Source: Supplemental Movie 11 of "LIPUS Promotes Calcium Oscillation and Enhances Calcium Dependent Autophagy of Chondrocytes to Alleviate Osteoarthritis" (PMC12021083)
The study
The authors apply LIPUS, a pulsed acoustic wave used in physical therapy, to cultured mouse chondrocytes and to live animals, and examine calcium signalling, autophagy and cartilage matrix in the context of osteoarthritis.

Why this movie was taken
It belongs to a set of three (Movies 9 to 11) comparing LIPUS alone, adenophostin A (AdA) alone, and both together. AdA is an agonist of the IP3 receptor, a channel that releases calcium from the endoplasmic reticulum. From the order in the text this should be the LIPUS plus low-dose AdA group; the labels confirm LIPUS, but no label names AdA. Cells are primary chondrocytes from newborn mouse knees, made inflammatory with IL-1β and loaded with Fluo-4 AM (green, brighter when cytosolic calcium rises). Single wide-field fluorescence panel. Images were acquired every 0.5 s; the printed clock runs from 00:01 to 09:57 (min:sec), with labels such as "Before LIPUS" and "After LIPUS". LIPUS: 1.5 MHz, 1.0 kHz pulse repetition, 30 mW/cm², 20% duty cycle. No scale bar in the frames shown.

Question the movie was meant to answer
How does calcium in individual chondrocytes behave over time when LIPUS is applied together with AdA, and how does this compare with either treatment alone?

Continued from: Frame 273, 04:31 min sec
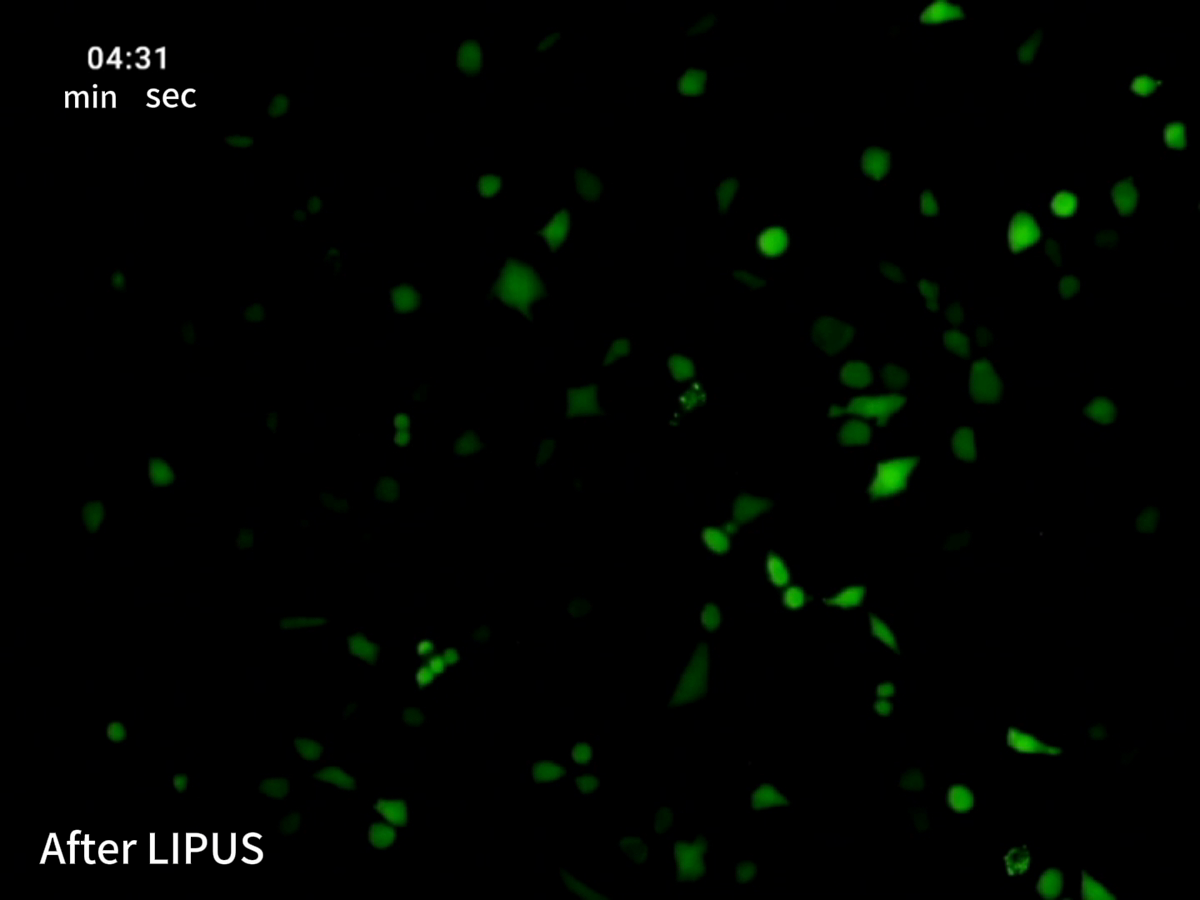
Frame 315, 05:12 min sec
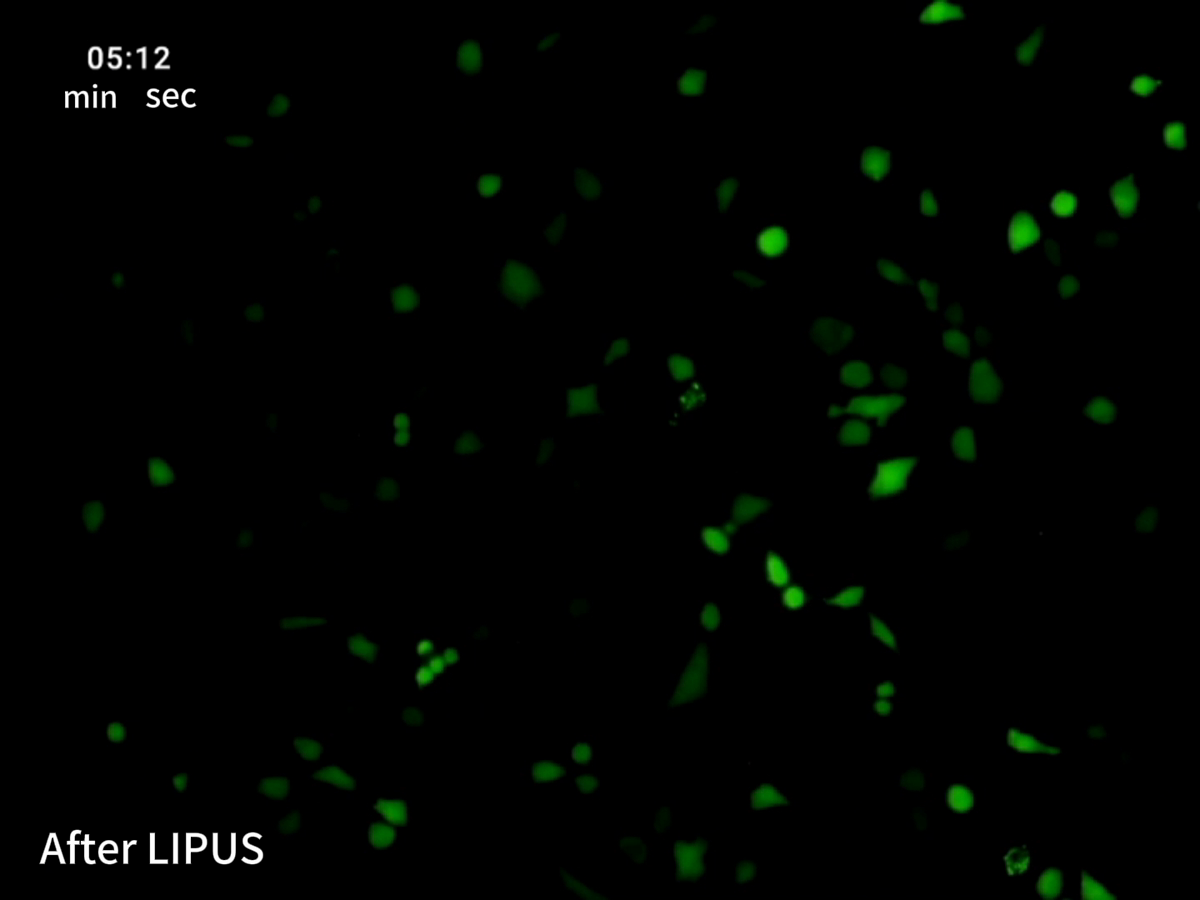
Neighbouring chondrocytes complete transients at different speeds about two minutes after ultrasound, which suggests that each clears calcium with its own balance of release and pumping. The spindle cell above the centre has dropped sharply by 04:38, whereas the broad polygonal cell beside it keeps rising, peaks near 04:42 and returns close to baseline by about 05:05. Its tapering tips fade with the body, supporting dye brightness rather than growth.

A four-pointed cell nearer the centre fires from about 04:43, peaks near 04:48, then fades over about 20 s. This staggered order, spindle, polygonal, then four-pointed, could reflect a diffusing messenger such as ATP, but a small cell lying between stays flat, so independent firing remains plausible. The spindle cell manages only a faint flicker near 04:52 and is otherwise quiet, so its rhythm is not fixed.

A small cell at lower centre spikes at about 04:50. By 05:12, a small cell above the right-hand cluster and others in the upper right have brightened, so new releases continue. The diamond-shaped cell begins to come down, losing about a third of its rise since 04:31, so removal is now winning over entry or release there.

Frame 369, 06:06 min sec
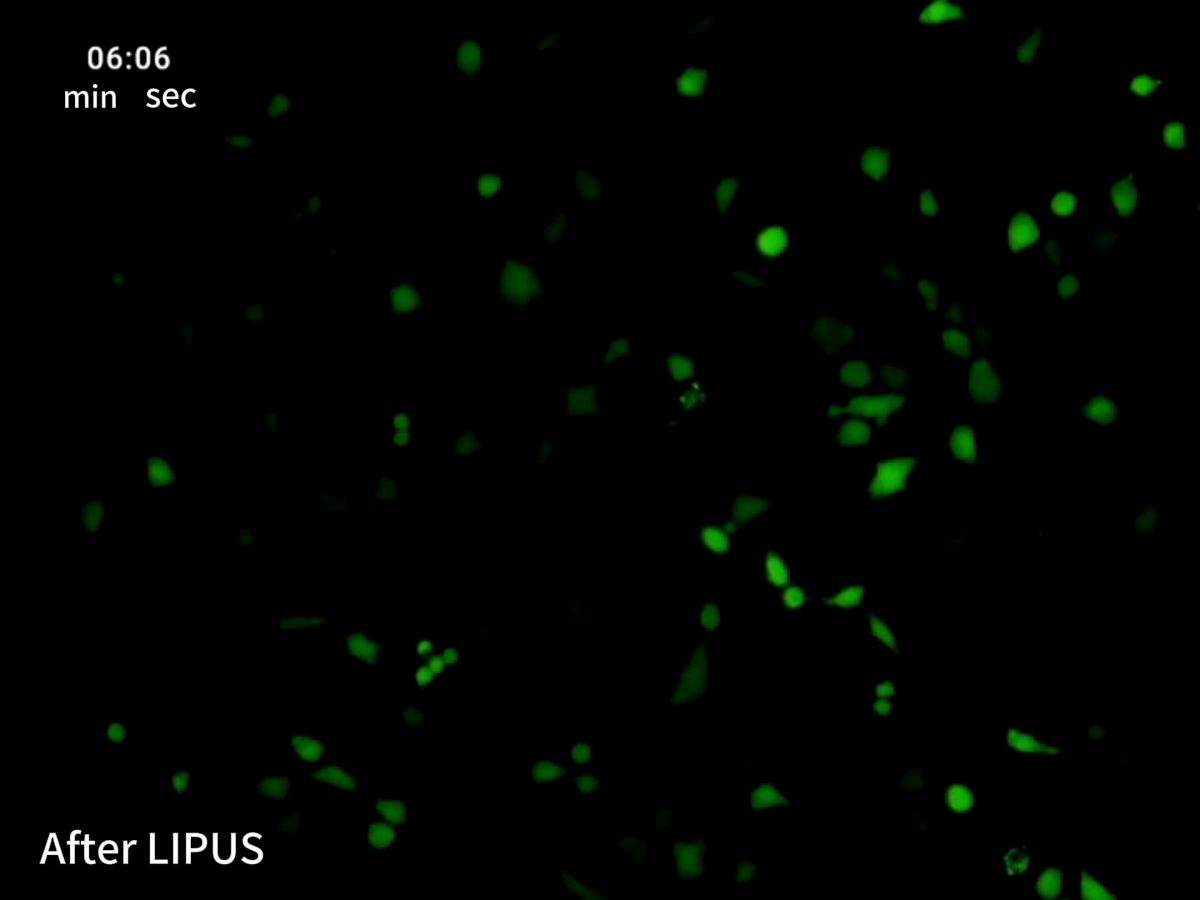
Two to three minutes after ultrasound, roughly a dozen chondrocytes raise their calcium in turn while earlier responders clear theirs. The small cell above the right-hand cluster fires in two close steps, peaking at 05:24, and is near baseline by about 05:40. A cell near the top of the field nearly doubles its signal between 05:38 and 05:51, then fades, and the cell below the elongated cluster cell gives a modest transient near 05:56. Removal over tens of seconds fits calcium pumps and sodium-calcium exchange outpacing release.

The isolated cell right of the cluster rises from about 05:21 to a peak near 05:49: its second transient, smaller than the one near 03:22, as if stores had only partly refilled or fewer receptors opened. The small lower-left firer also peaks again near 05:41. By 06:06, the cell beside the diamond-shaped cell and another at lower left are brightening, with quiet cells between them, so no wave links them.

The diamond-shaped cell changes little, staying below its peak but well above its starting level, so its long elevation probably needs continued entry or release. Residual IP3, AdA or spontaneous firing could each explain the scattered events.

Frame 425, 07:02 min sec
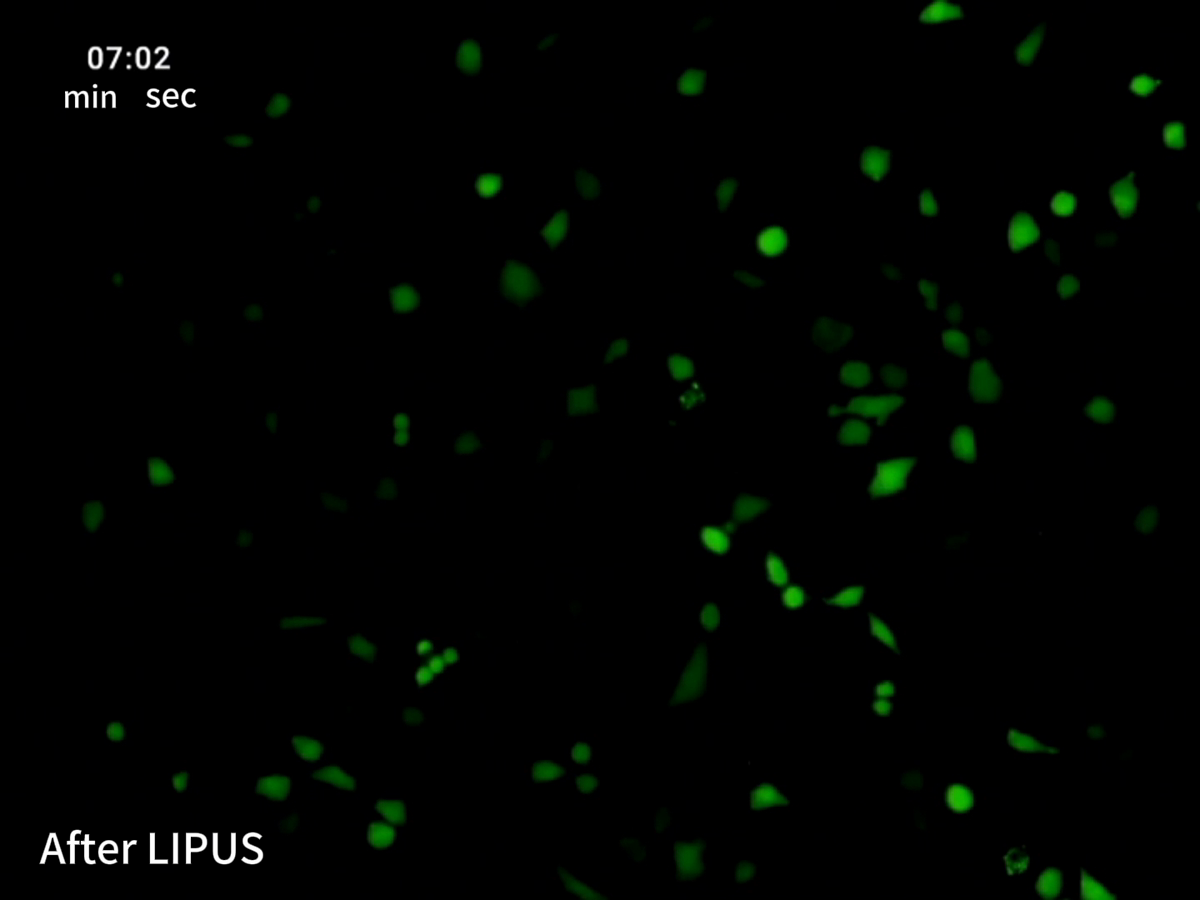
About four minutes after ultrasound, the chondrocytes still release calcium independently, and the spindle cell above the centre has resumed firing. It is dim until about 06:40, peaks at 06:47, dips by 06:56 and is bright again at 07:02. Two peaks about 16 s apart, after a long quiet spell, mean its IP3 receptors and stores do not recover on a fixed schedule; they reach only about half the height of the 02:32 peak, so its store may be less full. The broad polygonal cell beside it stays flat this time, which weakens the case for reliable coupling between them.

The cell beside the diamond-shaped cell doubles its signal, peaks near 06:35, then fades as pumps and exchangers clear calcium; the lower-left cell that was rising at 06:06 has also declined. In the lower right, two small touching cells rise and fall together, peaking near 06:43, perhaps through a shared junction, though blur between them could add to the match. By 07:02 another lower-left cell and a rounded cell above the centre are brighter.

The diamond-shaped cell goes on declining slowly. Activity this late probably reflects persistent IP3, AdA or spontaneous firing rather than direct acoustic force.

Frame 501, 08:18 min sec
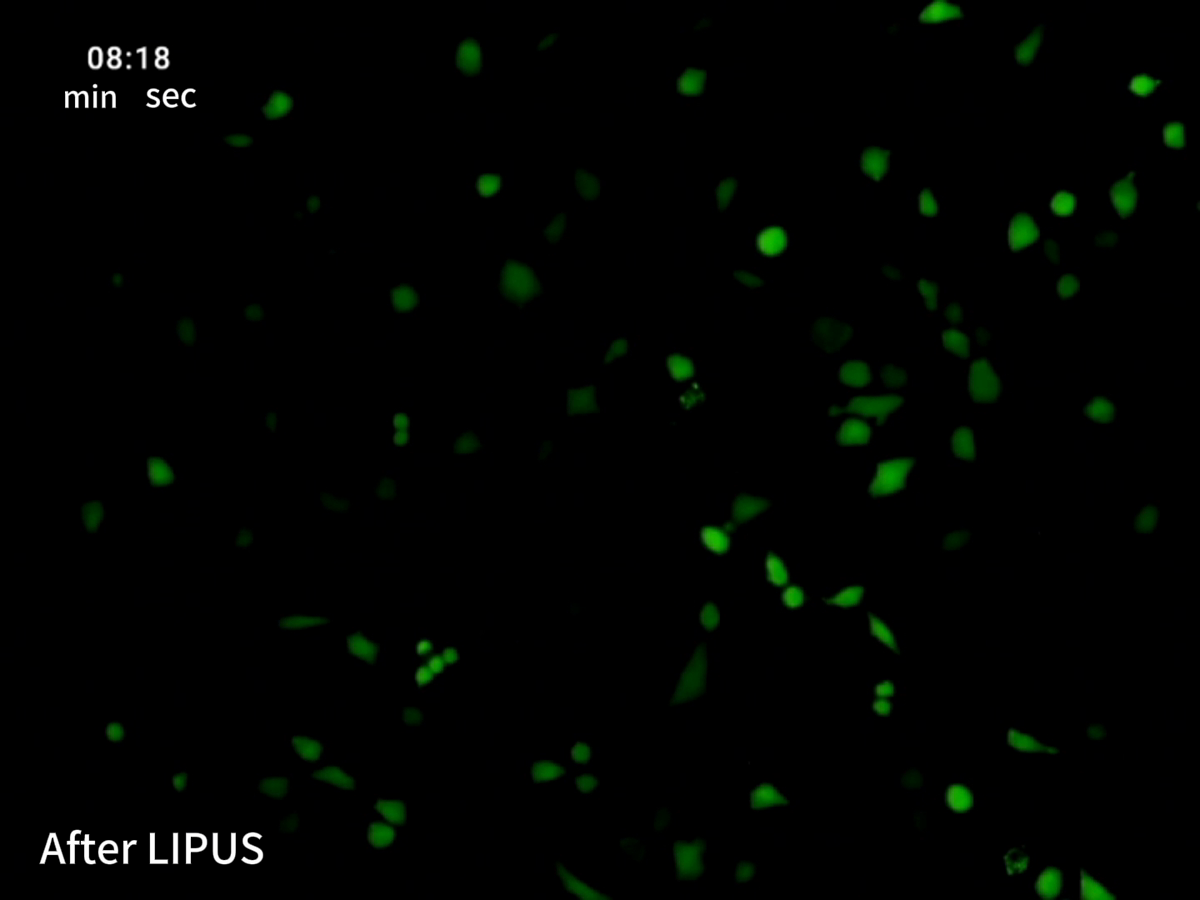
Five minutes after ultrasound, the chondrocytes still fire one by one, and a cell that had given only weak signals now produces a large, slow transient. This small cell, left of the stacked pair, had flickered faintly near 02:46 and 06:41; it brightens from about 07:22, climbs in two steps to a peak near 07:54 and is almost back to baseline by 08:18. A rise of roughly 30 s is slower than the early seven-second spike, suggesting gradual IP3-receptor recruitment or slow entry before pumps win. The pair beside it stays flat, so the signal remains within one cell.

The spindle cell above the centre has dropped by 07:15, shows a weak rebound near 07:31, then stays quiet, ending its latest burst. A lower-left cell bright at 07:02 also recovers.

One cell near the upper left brightens from about 07:30 and is still raised at 08:18, when a neighbour below the elongated cluster cell is also near a second peak. The diamond-shaped cell has now lost roughly three quarters of its rise, so its elevation was long but reversible. Persistent IP3 or AdA could sustain the new events, but spontaneous firing remains possible.

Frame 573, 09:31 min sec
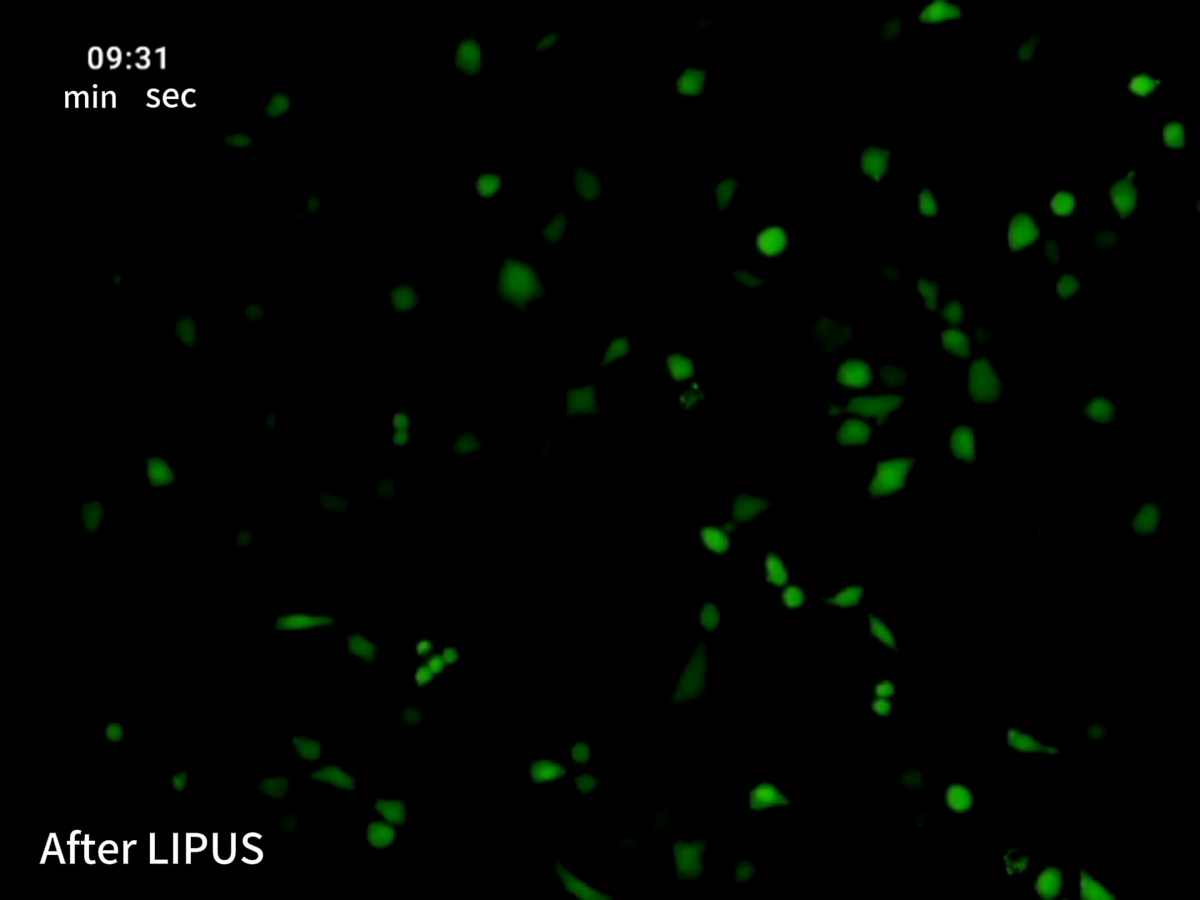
About six and a half minutes after ultrasound, the chondrocytes are still firing separately. A previously dim cell beside a bright rounded cell at lower right is at rest until about 08:42, bright by 08:54 and nearly back to baseline by 09:31. Its rounded neighbour holds steady, so the release stays private. An elongated cell above the lower-left group rises from about 08:50 to a peak near 09:14 and remains raised, suggesting that release or entry there outlasts the initial opening of channels. A cell at the top edge that had faded from view reappears and peaks near 08:53, so its dye was still present and low calcium probably contributed to its dimness.

From about 09:17 the broad polygonal cell above the centre brightens again, with a later rise in the small cell between it and the four-pointed cell. A shared messenger such as ATP is possible, but that small cell stayed flat in the polygonal cell's first transient. The rounded cell atop the right-hand cluster brightens abruptly at about 09:30.

The upper-left cell declines as calcium is cleared, and the diamond-shaped cell is near its starting brightness. Continued firing fits lasting IP3-receptor activation, but this movie by itself cannot demonstrate synergy with AdA.

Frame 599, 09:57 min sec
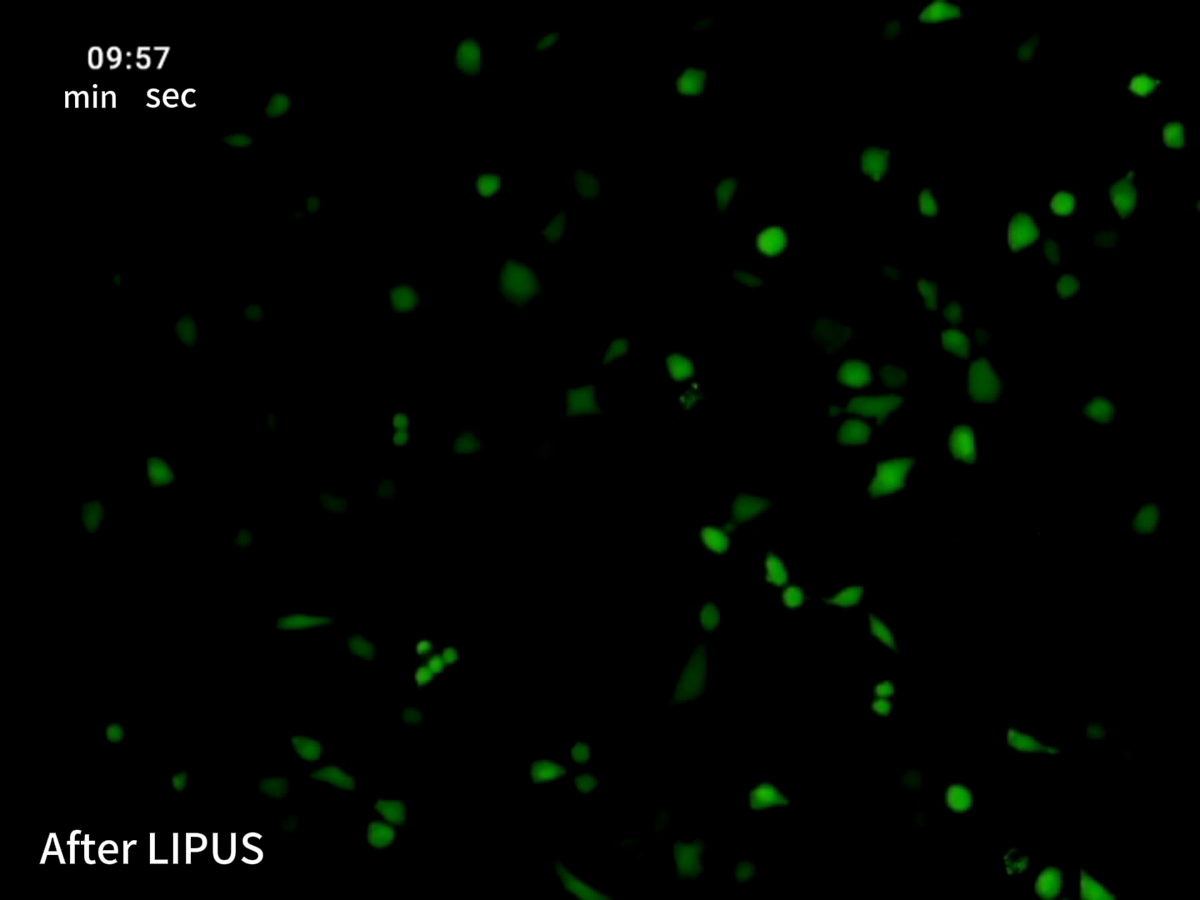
As recording ends, about seven minutes after ultrasound, several recently active chondrocytes are clearing calcium while a few others begin to rise. The broad polygonal cell above the centre falls steadily over the 26 s, its tapering tips fading with the body, and the smaller cell between it and the four-pointed cell peaks near 09:35, then dims too. The rounded cell atop the right-hand cluster also peaks near 09:35, then declines unevenly; the elongated cell above the lower-left group recovers slowly. Pumps and exchangers are probably outpacing release in each.

The cell beside the diamond-shaped cell is bright by 09:57, its second transient after the one near 06:35, and a lower-left cell that fired near 06:11 rises again. No wave links them, and the diamond-shaped cell stays near its starting brightness.

Over the whole movie, the chondrocytes show asynchronous transients, a diamond-shaped cell whose elevation lasted minutes and then decayed, and about fifteen cells, many in the upper right, that still stand above their resting level. This fits lingering IP3-receptor activity, but spontaneous firing remains possible, and attributing any of it to LIPUS plus AdA requires counts against the single treatments.

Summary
Chondrocytes keep cytosolic calcium low with pumps and exchangers; IP3 receptors or membrane channels can briefly overwhelm that removal. Before LIPUS, most cells held a dim Fluo-4 signal, but one fired by 00:16. LIPUS ran from 00:59 to 02:59. Within 25 s five scattered cells raised calcium while most stayed quiet. The spindle cell above the centre peaked at 01:06, 01:47 and 02:32, fired a burst from 03:15 to 03:50, then irregularly at 04:30, 06:47 and 07:02. This suggests an internal cycle of release, clearance and recovery rather than pacing by sound. The diamond-shaped cell climbed to about 02:15, held until about 04:31, then decayed almost to its starting level by 08:18, whereas about fifteen other cells stayed raised to the end. Raised cells did not drop together at switch-off. Firing continued asynchronously to 09:57, with no wave across the field; close neighbours coincided little more often than chance predicts.

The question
Calcium behaved individually: brief spikes, irregular repeats, slow transients and long elevations. Only one of 106 outlined cells peaked by at least half its own baseline in the first minute, against 13 during two minutes of LIPUS and 14 to 18 in each later two- to three-minute window. The best evidence is 01:00 to 02:06 for onset, 02:32 to 03:47 for persistence across switch-off, and 04:31 to 05:12 for staggered neighbours. By the same criterion, 41% of cells responded after the first minute here (43 of 106), 26% in Movie 9 (29 of 113; LIPUS labels) and 19% in Movie 10 (20 of 104; no LIPUS label). The combined movie stayed highest with looser and stricter criteria. In about the last three minutes, 15 cells responded here against 7 and 4. The combination therefore looks roughly additive and more persistent; the counts do not show more-than-additive synergy. AdA is about ten times more potent than IP3 and resists breakdown (PMC3585173), which could explain persistence. Limits: one field per treatment, AdA inferred from movie order, a one-minute baseline, and spontaneous firing, known in statically cultured chondrocytes (PMC5719003).

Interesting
First, a knob-tipped process beside the diamond-shaped cell starts drawing in at about 01:16, before most of that cell's calcium rise. Loss of a contact may have opened mechanosensitive channels; TRPV4 and PIEZO1 both respond to force at chondrocyte contacts (PMC5279942). I am confident of the order, not the cause or that the process belongs to this cell; test with a membrane dye, GsMTx4 and a TRPV4 blocker.

Second, the elongated cluster cell releases calcium first at one end at 03:42, and its body follows within about four seconds. Receptors or stores may be concentrated in that process. Confidence is high for the order; test with faster imaging and an IP3-receptor blocker.

Third, quiet cells fade by about a third by 05:00, but the fading nearly pauses in the second half of LIPUS and resumes around switch-off. Comparable quiet cells in Movie 10 stay almost flat. A small shared calcium rise under LIPUS could explain the pause; bleaching, focus, dye loss or display scaling could contribute, although one faded cell later reappeared at 08:53. Confidence is moderate; test with a ratiometric indicator and sham exposure.

